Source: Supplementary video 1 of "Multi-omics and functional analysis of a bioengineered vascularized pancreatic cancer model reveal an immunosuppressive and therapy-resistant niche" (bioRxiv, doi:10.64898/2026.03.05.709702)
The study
The authors build human pancreatic cancer spheroids from one to four cell types (PANC-1 cancer cells, pancreatic stellate cells, HUVEC endothelial cells, monocyte-derived macrophages), profile them, and embed them with blood vessel-forming cells in a microfluidic gel insert (OrganiX).

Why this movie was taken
It is live confocal imaging of a vascularized spheroid (four-cell type, according to the text) after human donor neutrophils were injected into the medium inlet, on about day 14 by the protocol. Green: GFP-PANC-1 cancer cells (the GFP construct carries a nuclear localisation signal). Blue: neutrophils (apparently labelled with CellTrace Violet). Orange: vasculature; its dye is not stated. Pale pinkish-white material is not identified in the paper. Endothelial cells and lung fibroblasts were seeded in the surrounding fibrin/collagen gel. Single panel, 100 frames; the printed clock, read as h:min:s, runs from 0:01:17 to 13:11:58, about 8 min per frame on average. Scale bar 200 µm.

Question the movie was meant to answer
How do neutrophils introduced into the vasculature behave over time relative to the vessels and the cancer cells?

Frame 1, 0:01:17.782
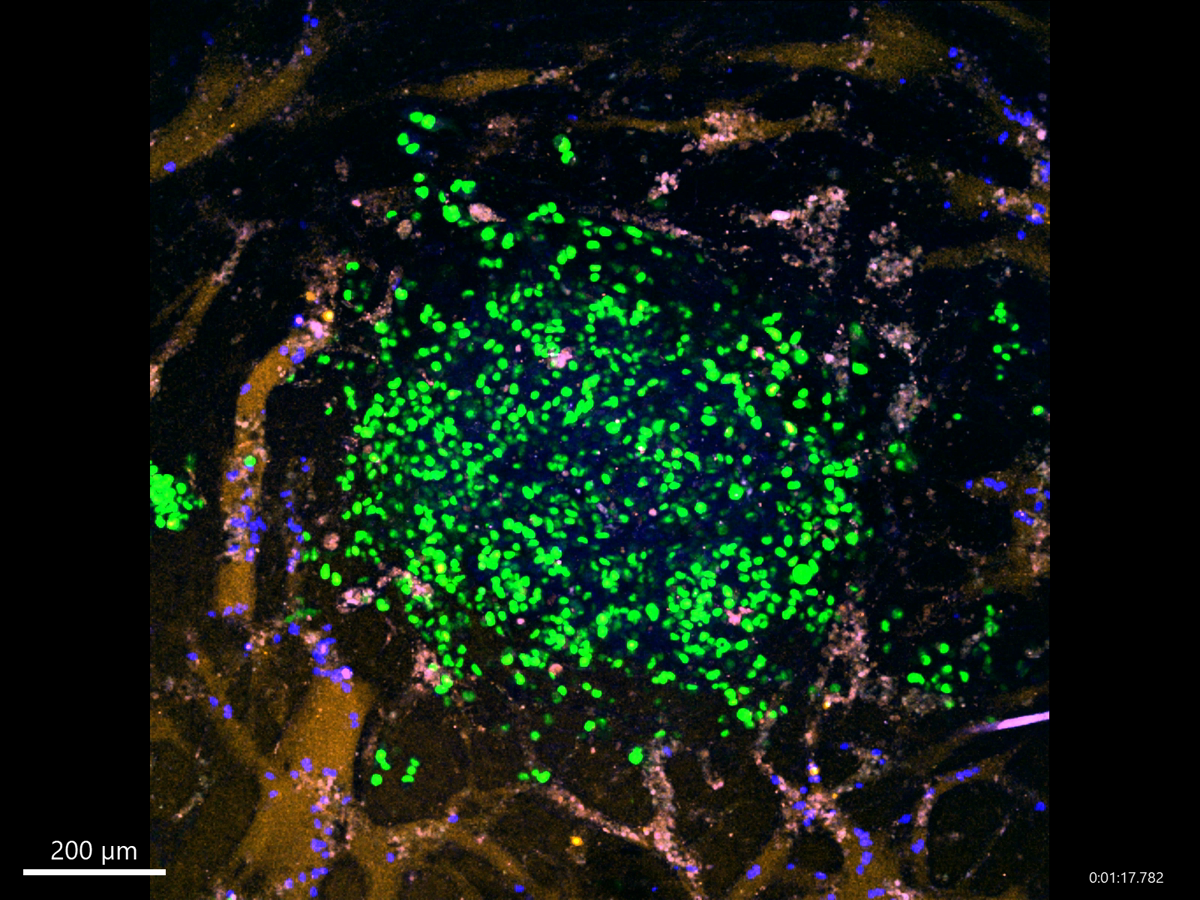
This is a human pancreatic tumour model: a spheroid of PANC-1 cancer cells, stellate cells, endothelial cells and macrophages, set in a fibrin/collagen gel where endothelial cells, supported by fibroblasts, have built vessels. Only the PANC-1 cells carry nuclear GFP, so the stellate cells and macrophages go unseen. In living tissue, neutrophils slow on activated endothelium, adhere, crawl, cross the wall and follow chemoattractants such as CXCL8, which tumour and stromal cells often secrete. The experiment asks how far donor neutrophils get along that route.

At the start, neutrophils have already entered the network but not visibly the tumour. They cluster in and along the vessels flanking the spheroid, especially the wide trunk and its branches, while almost no discrete neutrophils lie among the cancer nuclei. The faint violet haze in the core is not cell-shaped and may be background. One frame cannot separate adherent cells from drifting or trapped ones, or luminal cells from those just outside.

The cancer cells form a mass roughly 700 µm wide, with stragglers and small groups beyond its edge, suggesting dispersal into the gel. Vessel signal fades near the spheroid, where unidentified granular material traces branch-like paths, possibly poorly perfused vessels or cell debris.

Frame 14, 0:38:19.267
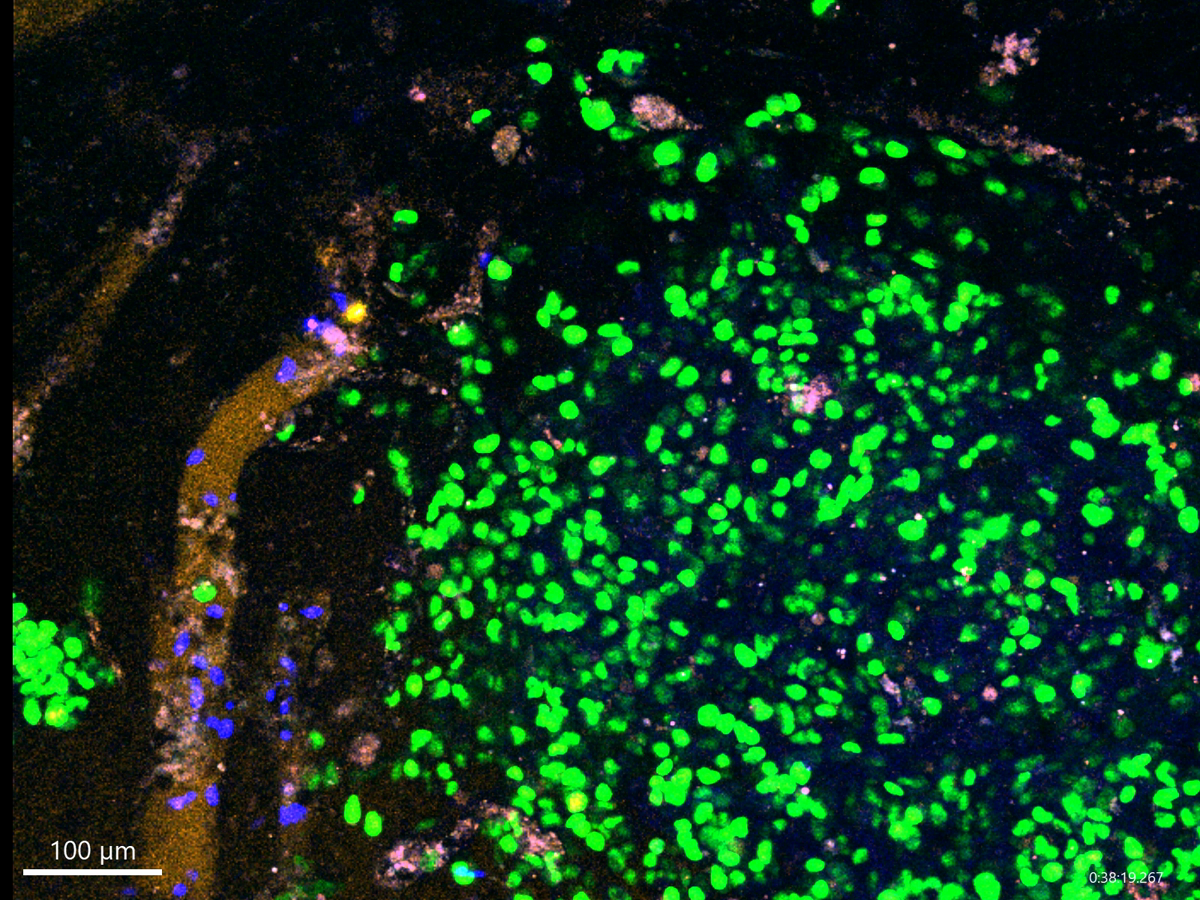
Over these 37 minutes most neutrophils stay with the vessels, but a few already work outside them. At 0:18 one lies just past the curved vessel's tumour-facing end, against a cancer cell carrying both GFP and vessel-channel signal; by 0:21 one overlaps that cell's far side, and at 0:38 one is still beside it. Another appears to travel about 40 µm along a granular branch between 0:04 and 0:18, abuts a pale-grained cancer nucleus, and by 0:38 lies near its starting place again. At the lower tumour margin a neutrophil signal comes to overlap a cancer nucleus by 0:38. Contact, overlap in depth and engulfment cannot be told apart.

Further back, a neutrophil at the vessel's edge at 0:18 is replaced at 0:21 by an elongated one about 18 µm away, just outside that edge. If it is the same cell, this may be an exit through the wall, although a cell sliding over or under the vessel would look alike.

Within the vessel and the narrow column beside it, neutrophils rearrange but are not swept away, so they are probably adhered, or lodged where flow is weak. The core still lacks discrete neutrophils, and the cancer nuclei keep their arrangement; one stays put over the curved vessel.

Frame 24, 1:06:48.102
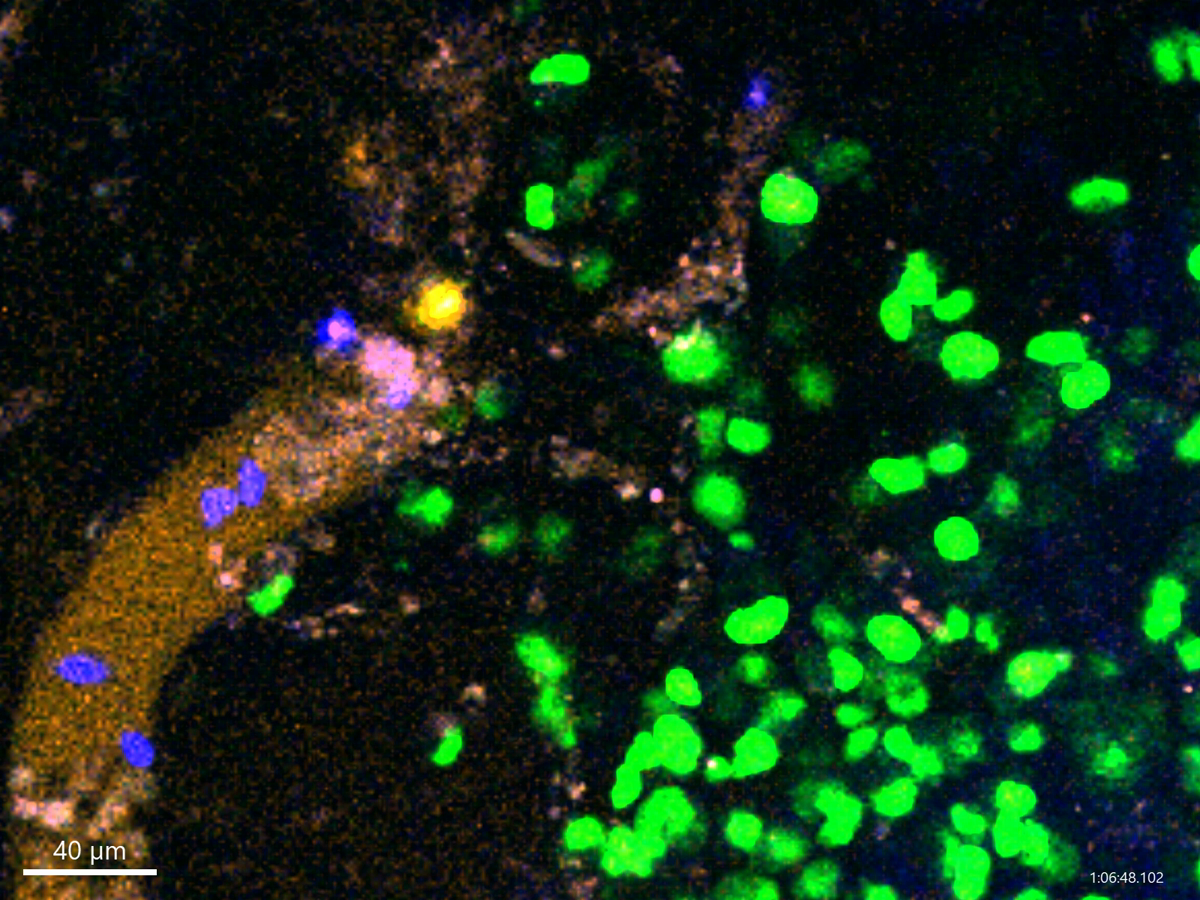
The neutrophils are shifting position locally, not advancing as a group into the tumour. Inside the curved vessel, two now lie side by side about 10–25 µm further from the tumour-facing end than the single signal seen there before, and the two below them have moved only about 9–13 µm. Such short, unequal displacements fit adherent or confined cells crawling on the endothelium better than free flow, although weak flow could nudge them too.

The neutrophil that lay beside the double-labelled cancer cell has gone by 0:55, its destination unseen, and that cancer cell stays in place, so the encounter ended without visible damage to it. A signal beside the pale material also goes, leaving one neutrophil at the vessel's end. The neutrophil on the granular branch, probably the same one, now lies about 25 µm further along it, away from the pale-grained nucleus it had abutted, which gives no sign of engulfment.

All these moves appear together at 0:55, because a new image arrives only about every 17 minutes here; paths and speeds in between cannot be read. The visible cancer nuclei hold their arrangement, and no discrete neutrophils appear among the denser ones.

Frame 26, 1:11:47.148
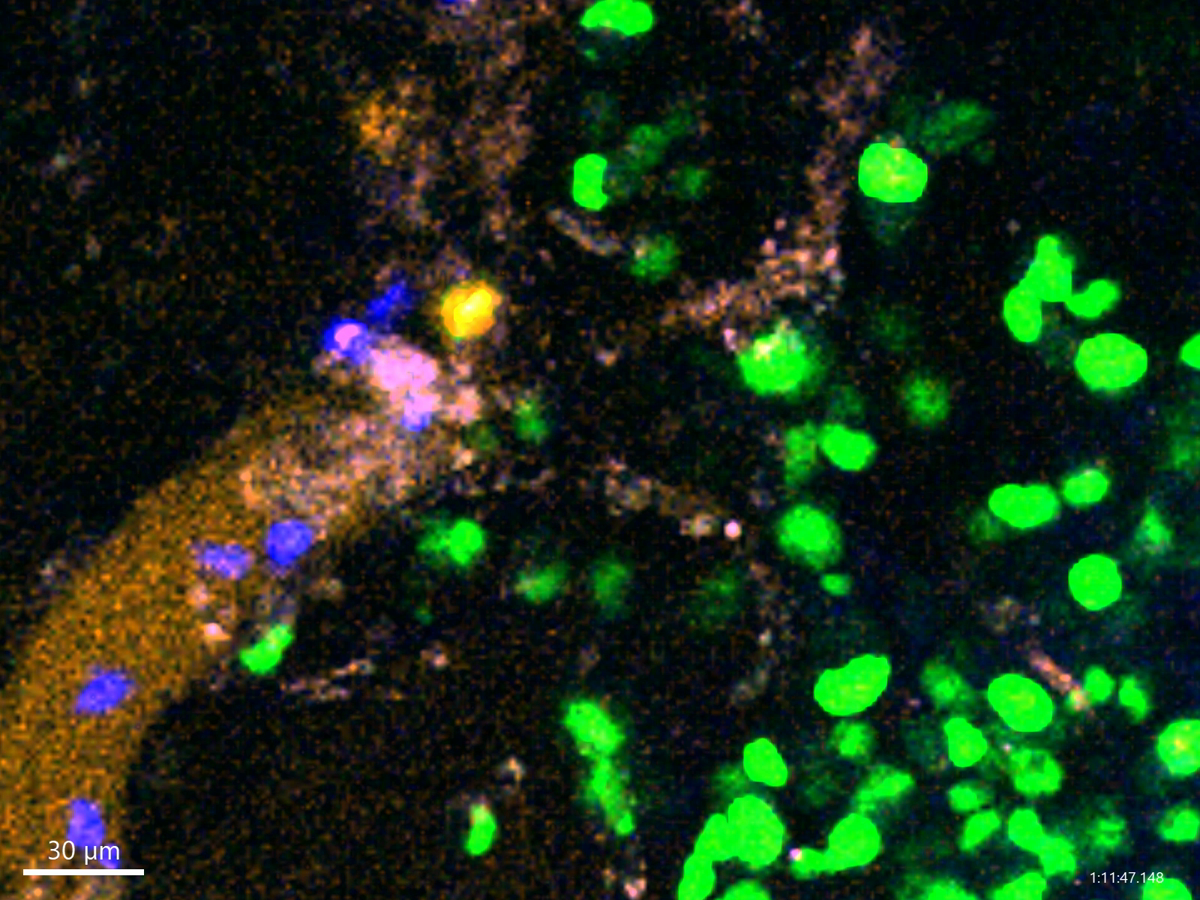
The neutrophils are still moving locally inside the vessel, and their directions now disagree. If identities are matched by nearest position, the adjacent pair has separated and shifted about 7 and 14 µm across the vessel toward its tumour-facing wall. A lower cell has moved about 20 µm toward the vessel's end, while its neighbour has barely moved. One current would hardly drive cells both across and along the vessel, so adherent crawling on endothelium becomes more likely than drift.

At the vessel's end, an elongated neutrophil appears beside the persistent one, consistent with arrival from the lumen, gel or another depth. The cell on the granular branch is gone; it sat near the field's edge, so it may have left the view or the imaged depth.

These changes appear together after 1:09:38, supporting stepwise updates, roughly 12–20 minutes apart, so longer paths may be missed. Cancer nuclei keep their arrangement, with no discrete neutrophils among them.

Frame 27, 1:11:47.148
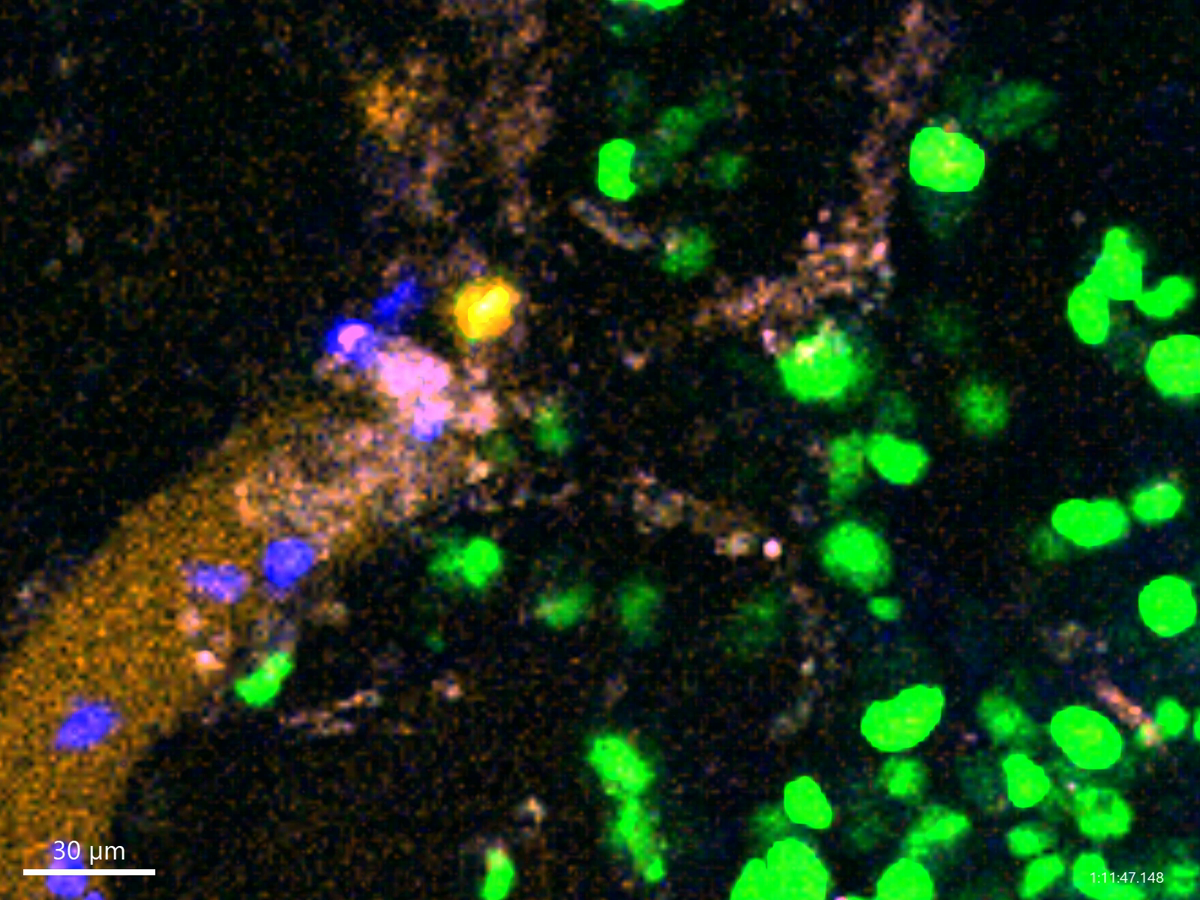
The system has not advanced: the clock is unchanged, and neutrophils, vessel and cancer nuclei keep the same relative positions once the closer zoom is allowed for. This view therefore gives no new evidence for or against crawling, adhesion or vessel crossing. It is still the state in which neutrophils occupy the curved vessel and its tumour-facing end, with no discrete ones among the cancer nuclei.

The closer view shows the double-labelled cancer cell, rounded and strongly positive in both the GFP and vessel channels. It could be a PANC-1 cell that has taken up the vascular dye, a dying autofluorescent cell, or a cancer nucleus overlapping vessel-labelled material at another depth. Neutrophils lay against it between 0:18 and 0:38, but it already carried both signals at 0:01, so those visits did not cause them. No neutrophil touches it at this time.

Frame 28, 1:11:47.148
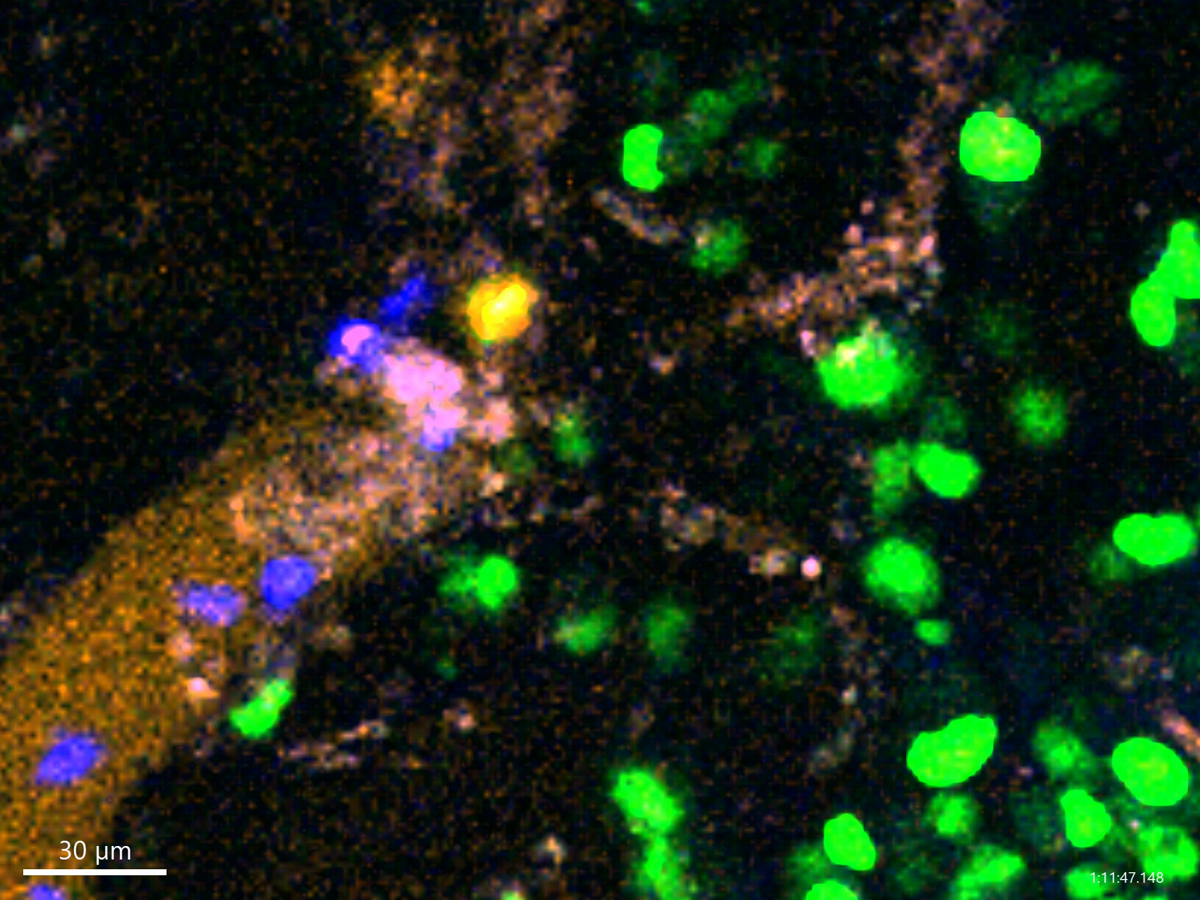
The system has not moved on: the clock is still at 1:11:47, and the neutrophils, vessel and cancer nuclei keep the same relative positions once the closer zoom is allowed for. This interval therefore says nothing new about crawling, adhesion or wall crossing, and cancer nuclei lost from view have not migrated.

The closer view does show that the neutrophils at the vessel's tumour-facing end are in intimate association with the unidentified pale material. One has a compact pale spot within its outline, and another borders a brighter pale mass roughly 15 µm across. The spot has sat inside that neutrophil's outline since 0:01, while the cell stayed within about 10 µm of its place. Such constancy fits debris taken up before the recording began, which neutrophils readily do, by a cell that is adhered or trapped. A pale dying cell or material fixed at another depth remains possible. No discrete neutrophil lies among the visible cancer nuclei.

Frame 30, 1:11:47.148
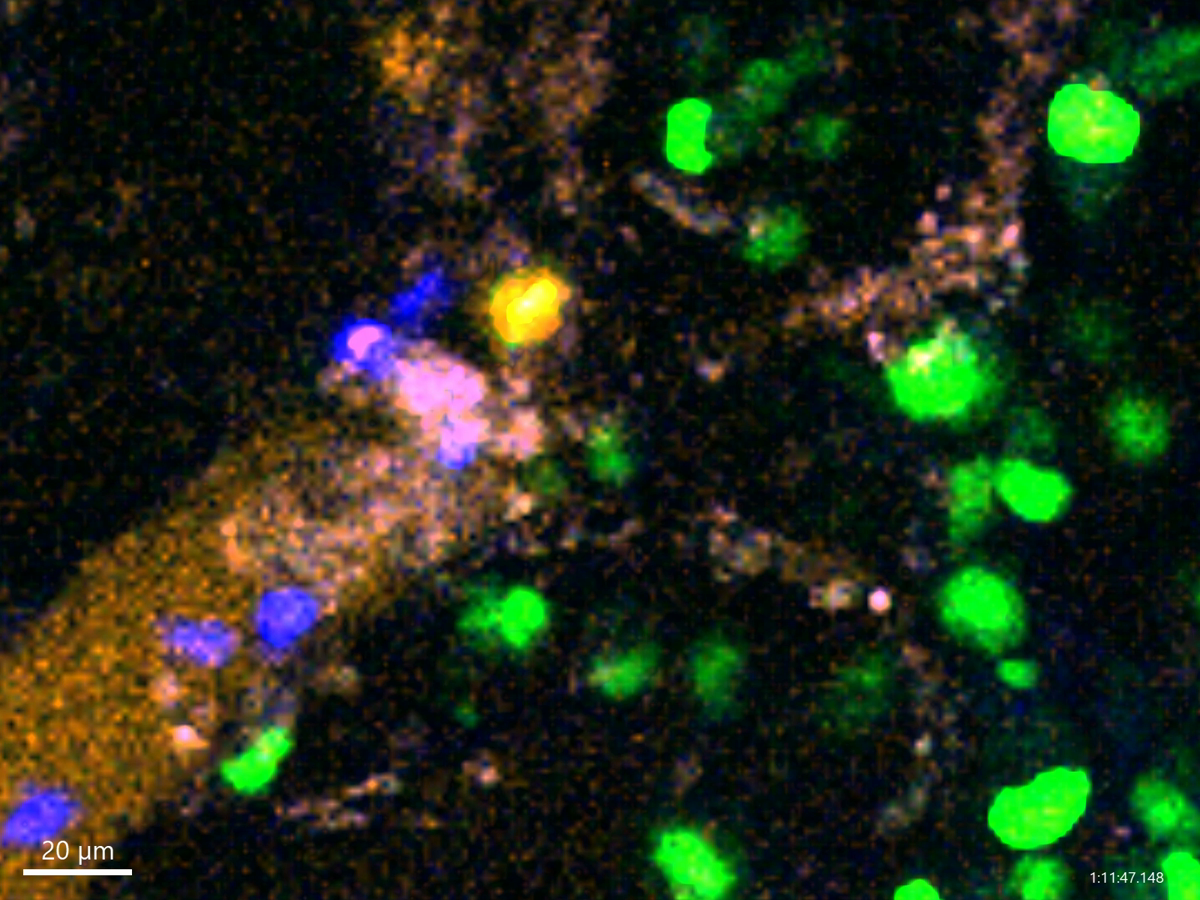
The system has not moved on: the clock is still at 1:11:47, and neutrophils, vessel and cancer nuclei keep the same relative positions once the closer zoom is allowed for. No crawling, wall crossing or uptake can be read from this interval, and no discrete neutrophil lies among the cancer nuclei in view.

The closer view does sharpen one question. The vessel signal fills the curved vessel's width fairly evenly and fades where the granular pale material begins, and the neutrophils at its tumour-facing end sit at or beyond that fading edge. They may have left the vessel. Equally, they may still be in a lumen that the dye no longer reaches, because debris blocks it or the vessel turns out of the imaged depth. The three neutrophils further back overlap the vessel signal and are probably luminal or on its wall. Without a wall marker or a depth view, extravasation remains unproven.

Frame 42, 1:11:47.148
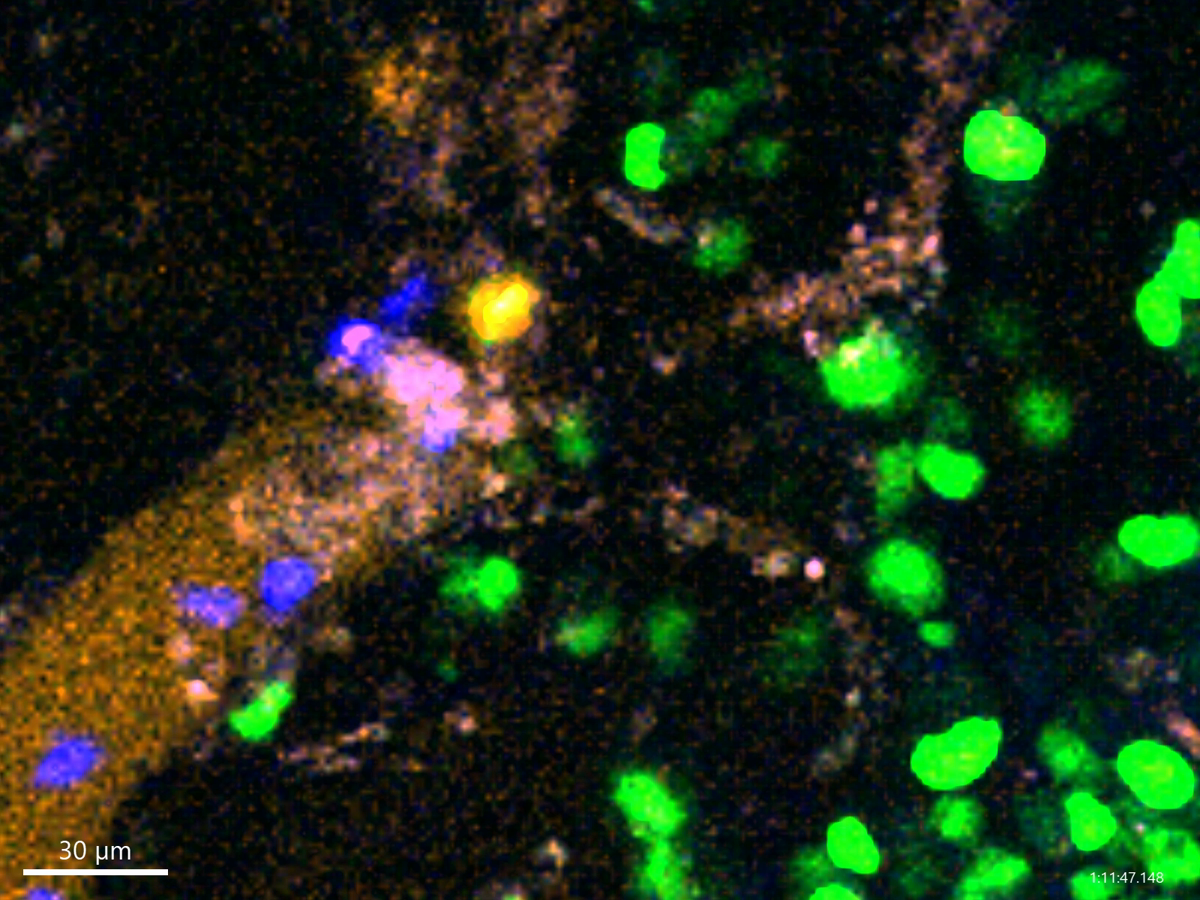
The system has not moved on: the clock is still at 1:11:47, and neutrophils, vessel and cancer nuclei keep the same relative positions as the view widens again. Cancer nuclei and a further neutrophil signal in the vessel that come into view have not migrated there, and nothing new can be said about crawling or crossing.

The wider view shows no discrete neutrophils among the denser cancer nuclei, roughly 100 µm or more beyond the vessel's end, so at this time the neutrophils remain on the vessel side of the tumour border.

One cancer cell abuts a granular, branch-like track and carries pale grains over the side facing it. It may have taken up debris from a regressing vessel or dying cells, or the grains may simply lie above or below it. The track is empty of neutrophils now, but it is the branch on which one was seen from 0:04 to 0:55, next to this same cancer cell at 0:18 and 0:21. Neutrophils can therefore use it as a path along the tumour border, though that one did not go on among the denser nuclei.

